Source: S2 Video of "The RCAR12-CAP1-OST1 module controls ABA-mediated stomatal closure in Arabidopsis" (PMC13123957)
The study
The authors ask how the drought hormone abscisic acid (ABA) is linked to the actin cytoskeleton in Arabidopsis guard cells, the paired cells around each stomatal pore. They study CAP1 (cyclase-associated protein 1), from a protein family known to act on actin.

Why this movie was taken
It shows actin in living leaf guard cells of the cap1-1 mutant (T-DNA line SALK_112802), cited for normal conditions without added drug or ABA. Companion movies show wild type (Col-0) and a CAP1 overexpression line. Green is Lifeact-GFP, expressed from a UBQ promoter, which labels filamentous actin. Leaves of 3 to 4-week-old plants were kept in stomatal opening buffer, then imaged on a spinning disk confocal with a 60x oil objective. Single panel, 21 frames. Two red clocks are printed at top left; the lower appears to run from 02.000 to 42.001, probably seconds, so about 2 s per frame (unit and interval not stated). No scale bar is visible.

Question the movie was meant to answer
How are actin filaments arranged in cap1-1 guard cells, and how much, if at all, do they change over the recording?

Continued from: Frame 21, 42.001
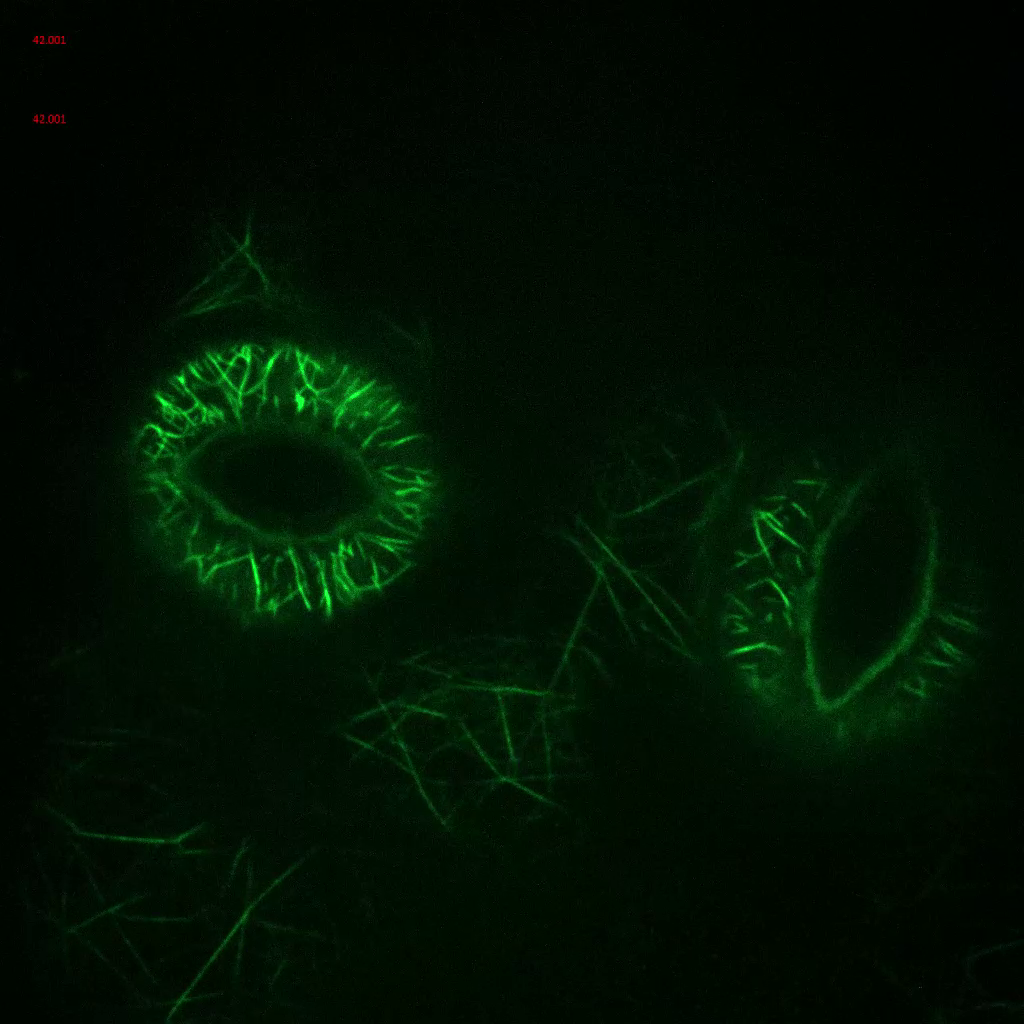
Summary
Guard cells open the stomatal pore by swelling against stiff pore-side walls, and their cortical actin is known from other work to reorganise when ABA closes it. That needs filaments to be severed and monomers recycled, and CAP proteins support the recycling. In these cap1-1 guard cells, Lifeact-GFP marks a mostly radial array of short filaments or bundles, with forks and a compact clump. Most thick bundles can be matched from 02.000 to 42.001 (probably seconds). Finer actin remodels around them: in the second stoma a crossing forms by 14.000 and one of its arms is gone by 38.001, when a bent strand is attached to a bright neighbour; in the better-focused stoma a new strand appears beside the clump by 30.000 and bridges toward the next bundle by 38.001. Pavement-cell cables are looser. One cable below the better-focused stoma parts by 14.000, realigns by 20.001 and parts again by 26.001; its lower piece loses its upper part at 34.000 and largely recovers by 40.001. Both pores keep their width, as expected for an unstimulated recording this short.

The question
In the better-focused cap1-1 stoma, actin runs mainly radially from the pore side to the outer wall, as short strands with some forks and crossings; the second stoma looks similar where it is in focus. The array changes little. The guard-cell actin pattern still correlates at about 0.95 with itself after 10 s and 0.9 after 38 s, with no obvious bleaching and drift below one pixel. In companion movies at the same 2 s spacing, the 10 s value is about 0.65-0.75 in wild-type and 0.35-0.45 in CAP1-overexpressing guard cells, whose filaments visibly change places. This ordering fits slower actin rearrangement without CAP1 and faster rearrangement with more of it. It compares one recording per genotype, with two or three stomata each; the wild-type movie softens partway through, the last overexpression frames jump in brightness, and actin density differs between movies. It measures how long the pattern persists, not severing or monomer recycling. More plants, filament lifetimes and severing rates are needed.

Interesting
First, a pavement-cell cable parts, realigns and parts again at one site (14.000 to 26.001), then loses and regains the top of its lower piece (34.000 to 40.001). Overlapping bundles may zip and unzip under myosin or streaming forces. I am fairly sure of the movement, less of the cause. Faster imaging in z, with myosin mutants or inhibitors, would separate this from severing.

Second, a compact Lifeact-GFP clump stays beside the same strands throughout, and the new bridging strands join next to it. It could be a bundle junction, an organelle-associated patch or a Lifeact artefact. Its persistence is clear; its identity is unknown. Organelle markers, a second actin reporter such as fABD2 and photobleaching recovery would test these.

Third, guard-cell bundles hold position while pavement-cell cables swing and make and lose contacts (10 s correlation about 0.95 against 0.77, part of the gap being the dimmer signal in pavement cells). In the wild-type movie the two cell types change at similar rates, so the stillness of guard-cell actin may be linked to CAP1 loss rather than to cell type alone. In open wild-type stomata radial filaments are already the ones most often bundled and retained (PMC6600335), so CAP1 loss might exaggerate a normal bias. That is a guess from single recordings; filament lifetimes in both cell types, in wild type, cap1-1 and a complemented line, would test it.

